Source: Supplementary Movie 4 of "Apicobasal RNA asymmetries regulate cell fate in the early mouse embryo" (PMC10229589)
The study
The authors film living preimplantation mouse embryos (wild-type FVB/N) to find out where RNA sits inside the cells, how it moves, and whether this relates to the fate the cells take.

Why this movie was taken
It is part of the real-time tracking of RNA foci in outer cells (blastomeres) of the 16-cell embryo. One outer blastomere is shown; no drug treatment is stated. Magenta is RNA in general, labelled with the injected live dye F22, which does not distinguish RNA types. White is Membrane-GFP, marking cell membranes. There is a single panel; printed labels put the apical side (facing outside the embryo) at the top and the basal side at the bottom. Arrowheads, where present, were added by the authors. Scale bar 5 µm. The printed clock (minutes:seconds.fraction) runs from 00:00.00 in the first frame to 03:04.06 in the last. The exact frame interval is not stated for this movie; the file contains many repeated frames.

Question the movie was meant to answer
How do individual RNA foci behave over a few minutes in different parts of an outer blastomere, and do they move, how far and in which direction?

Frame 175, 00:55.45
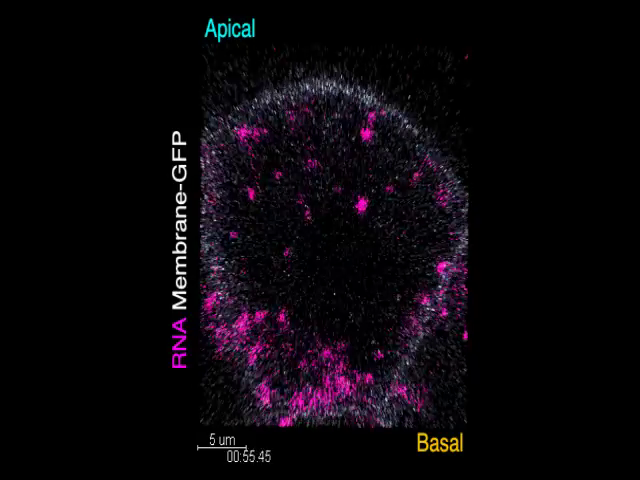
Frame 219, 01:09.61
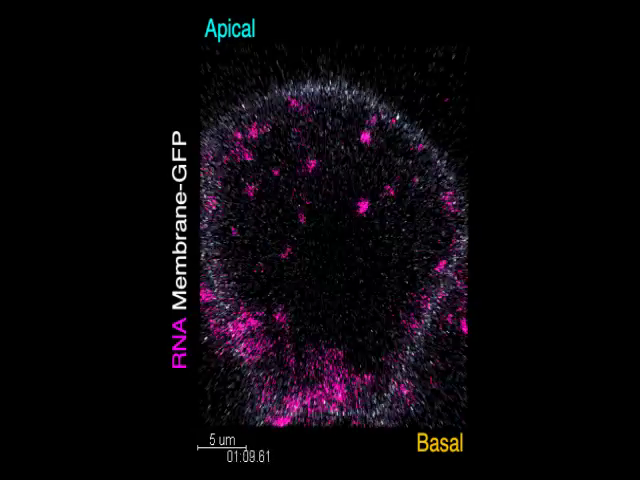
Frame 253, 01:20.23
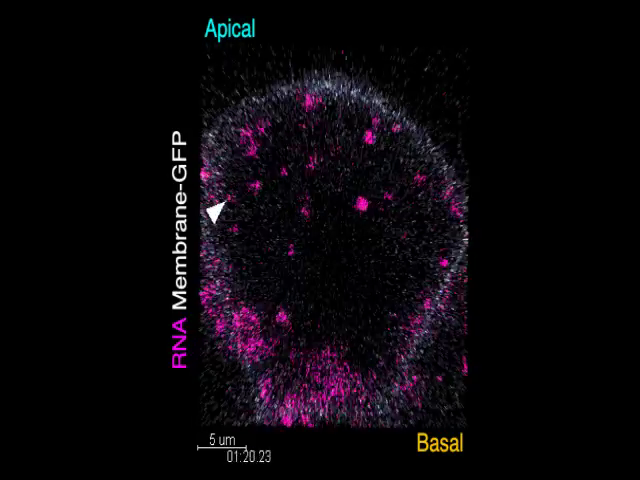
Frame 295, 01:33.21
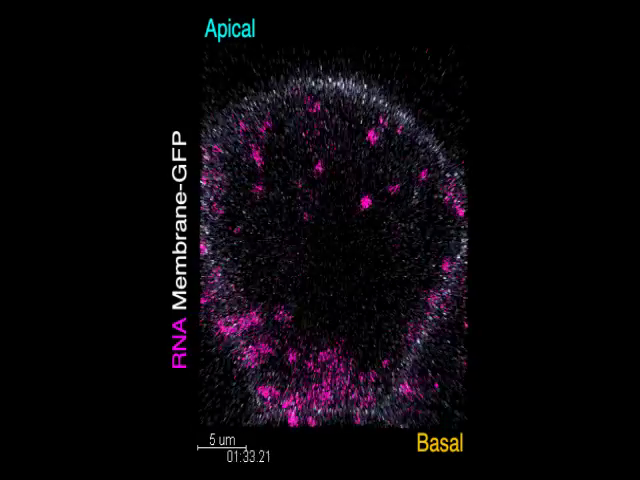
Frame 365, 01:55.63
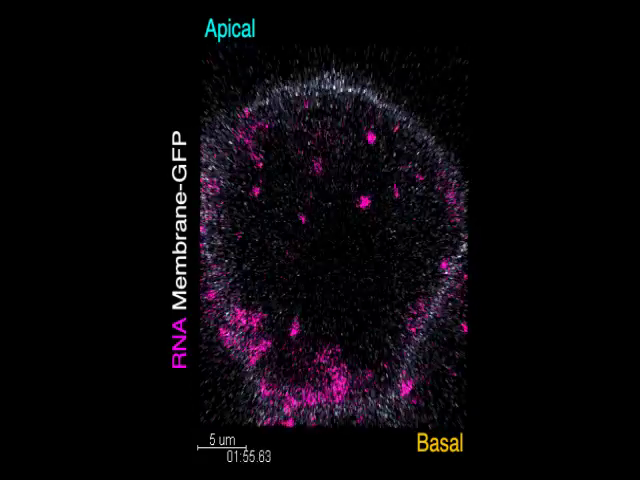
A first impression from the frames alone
The same apical focus makes two basal-inward excursions and returns both times, as if on an elastic tether. Seen: besides the authors' marked excursion (about 02:07-02:23), the focus is displaced basally and inward at 00:57.81 (frame 183), by roughly 0.8-0.9 µm relative to the nearly still deepest focus. By 01:02.53 (frame 200) it is largely back. Note 10 missed this because it compared only the end points. The later excursion goes the same way, is larger (about 1.6 µm), and also returns close to its starting region. Inference: repeated outward motion along one line with return fits an elastic tether, a short track used by opposing motors, or recoil of a local network. It fits unconstrained diffusion less well. The two excursions sample different amplitudes of what could be one restoring mechanism.

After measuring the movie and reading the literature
RNA spot darts inward twice, partly returns
In one cell of one living mouse embryo, one bright RNA spot near the outer surface jumped inward by about 1 and then 1.7 micrometres within seconds; it got about half way back the first time and most of the way back the second time, and a second spot about 6 micrometres away made the first jump with it.

No test of mechanism was possible in this movie: it has no microtubule, lysosome or actin label at this focus, no drug, and no three-dimensional track. What can be checked is the movement, in one focus of one cell, over two events.

Both inward jumps are there. After repeated frames are removed, the movie has 157 images 1.18 s apart. Relative to three other apical foci, the focus is steady to about 0.1 µm per step, then moves 0.96 µm at 56.6-57.8 s and 1.69 µm at 128.6-134.5 s. Amplitudes stay within 0.84-1.02 and 1.48-1.88 µm whichever reference is used. Whole-field drift does not explain them, and arrowhead occlusion could shift the second by only about 0.1 µm. Depth movement in the perspective rendering is not excluded as part of the first.

The returns differ. The second decays with a time of about 7 s and is mostly complete by 40 s. The first drops by half within one image and then stays about 0.4 µm from its start for 50 s. The two directions differ by 20°. Just before the second jump, the focus also moved 0.6 µm the other way. These counts go against one spring acting along one line.

A second focus, about 6 µm away, jumped in the same image as the first excursion and in a similar direction. The chance of such a match is 0.018-0.033 after allowing for all pairs. It is one event of two, one partner of four, and the partner was faint just before. It suggests a shared filament or local network, but does not show it.

Short motor-driven runs with reversal remain the likeliest account (0.45), with movement of a shared structure next (0.3). Support is indirect: in Movie 6, one lysosome-associated RNA focus runs out and comes partly back; in Movie 3, the two marked foci do not return. The slow sway of the cell resembles known cortical waves, but the first of three surface minima has no excursion.

The paper uses this movie to contrast mobile apical foci with static basal ones. Its arrowheads mark the second excursion, its track plot includes winding paths, and the passages I read do not discuss returns. Reversing cargo and two-way lysosome-linked RNA transport are well known. What remains as new is only the single coupled jump.

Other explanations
(a) Shared filament or local network displaces several foci (sliding, buckling, actomyosin pull): 0.3. For: A and C jump in the same 1.18 s step in similar directions, corrected P 0.018-0.033. Against: 1 of 2 events; C dim beforehand; B, D and A's cortical neighbour stay.
(b) Private elastic tether giving one restoring mechanism: 0.08. For: excursion 2 decays with 6.9 s. Against: excursion 1 does not restore, C shares it, opposite pre-movement, 20° axis change. Two events cannot test force against extension.
(c) Cortical contraction wave as sole cause: 0.04; as trigger, open. Foci sway with a spectral peak at 62 s; apical radius minima at 10.6, 66.1, 127.4 s against onsets 56.6 and 128.6 s. Against: no excursion at the first minimum (2 of 3 minima); onset leads one minimum by about 9 s and follows the other by about 1 s; excursions survive subtraction of common motion; arrowheads hide cortex from 125 s.
(d) Artefact (jolt, parallax, occlusion, particle swap): 0.08. Perspective rendering is present and A's first direction lies about 11° from the depth direction. Methods describe high-speed series as one 1 µm plane, but do not name Movie 4, so a depth component is not excluded for excursion 1. Occlusion can explain only 0.07-0.14 µm.
(e) Other or undetermined, including free diffusion: 0.05. Median two-step displacement is 0.15 µm against up to 1.3 µm.

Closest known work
Nearest in pattern: PMC10662051 (opened): vesicles with dynein and kinesin-3 run, pause and reverse in vitro without regulators. Differs: purified, no RNA, no embryo.
Nearest in cargo: PMC6890474 (opened): RNA granules hitchhike on lysosomes through Annexin A11, in both directions in axons. Differs: long runs, no repeated excursion from one site.
PMC4674899 (opened): endosomes on a laser-induced elastic tether stall gradually and recoil; jumps 0.2-1.4 µm. Differs: 150 fps, many jumps, force law fitted; here none can be.
PMC8982894 (opened): periodic cortical contraction waves in mouse blastomeres, about 80 s at the 8-cell stage, present at 16 cells. Does not track cargo.
PMC10229589 (opened): the source.
Abstract only: PMC3640089 (bidirectional RNA transport, Xenopus), PMC3431353 (tug-of-war with loose coupling).
Left as new: only a hint, one event, that two RNA foci in a mouse blastomere are displaced together.

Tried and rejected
Global drift or jolt as cause: rejected. Particle swap for A: rejected; for C not fully excluded. My earlier statement that both excursions creep back to near the old place within about half a minute was wrong for excursion 1. First occlusion test returned zero because the mask probably missed the spot; redone with graded overlap. First cortex measurement included the arrowhead; redone masked. First Movie 6 track was clipped; redone, though the object still touches the crop edge at the turn, so the outward distance is uncertain. Single-pair coincidence P of 0.013 replaced by corrected 0.018-0.033. A's next largest steps include one at 158.1 s with direction opposite to the excursions. Speed-against-extension law: not attempted, two events.

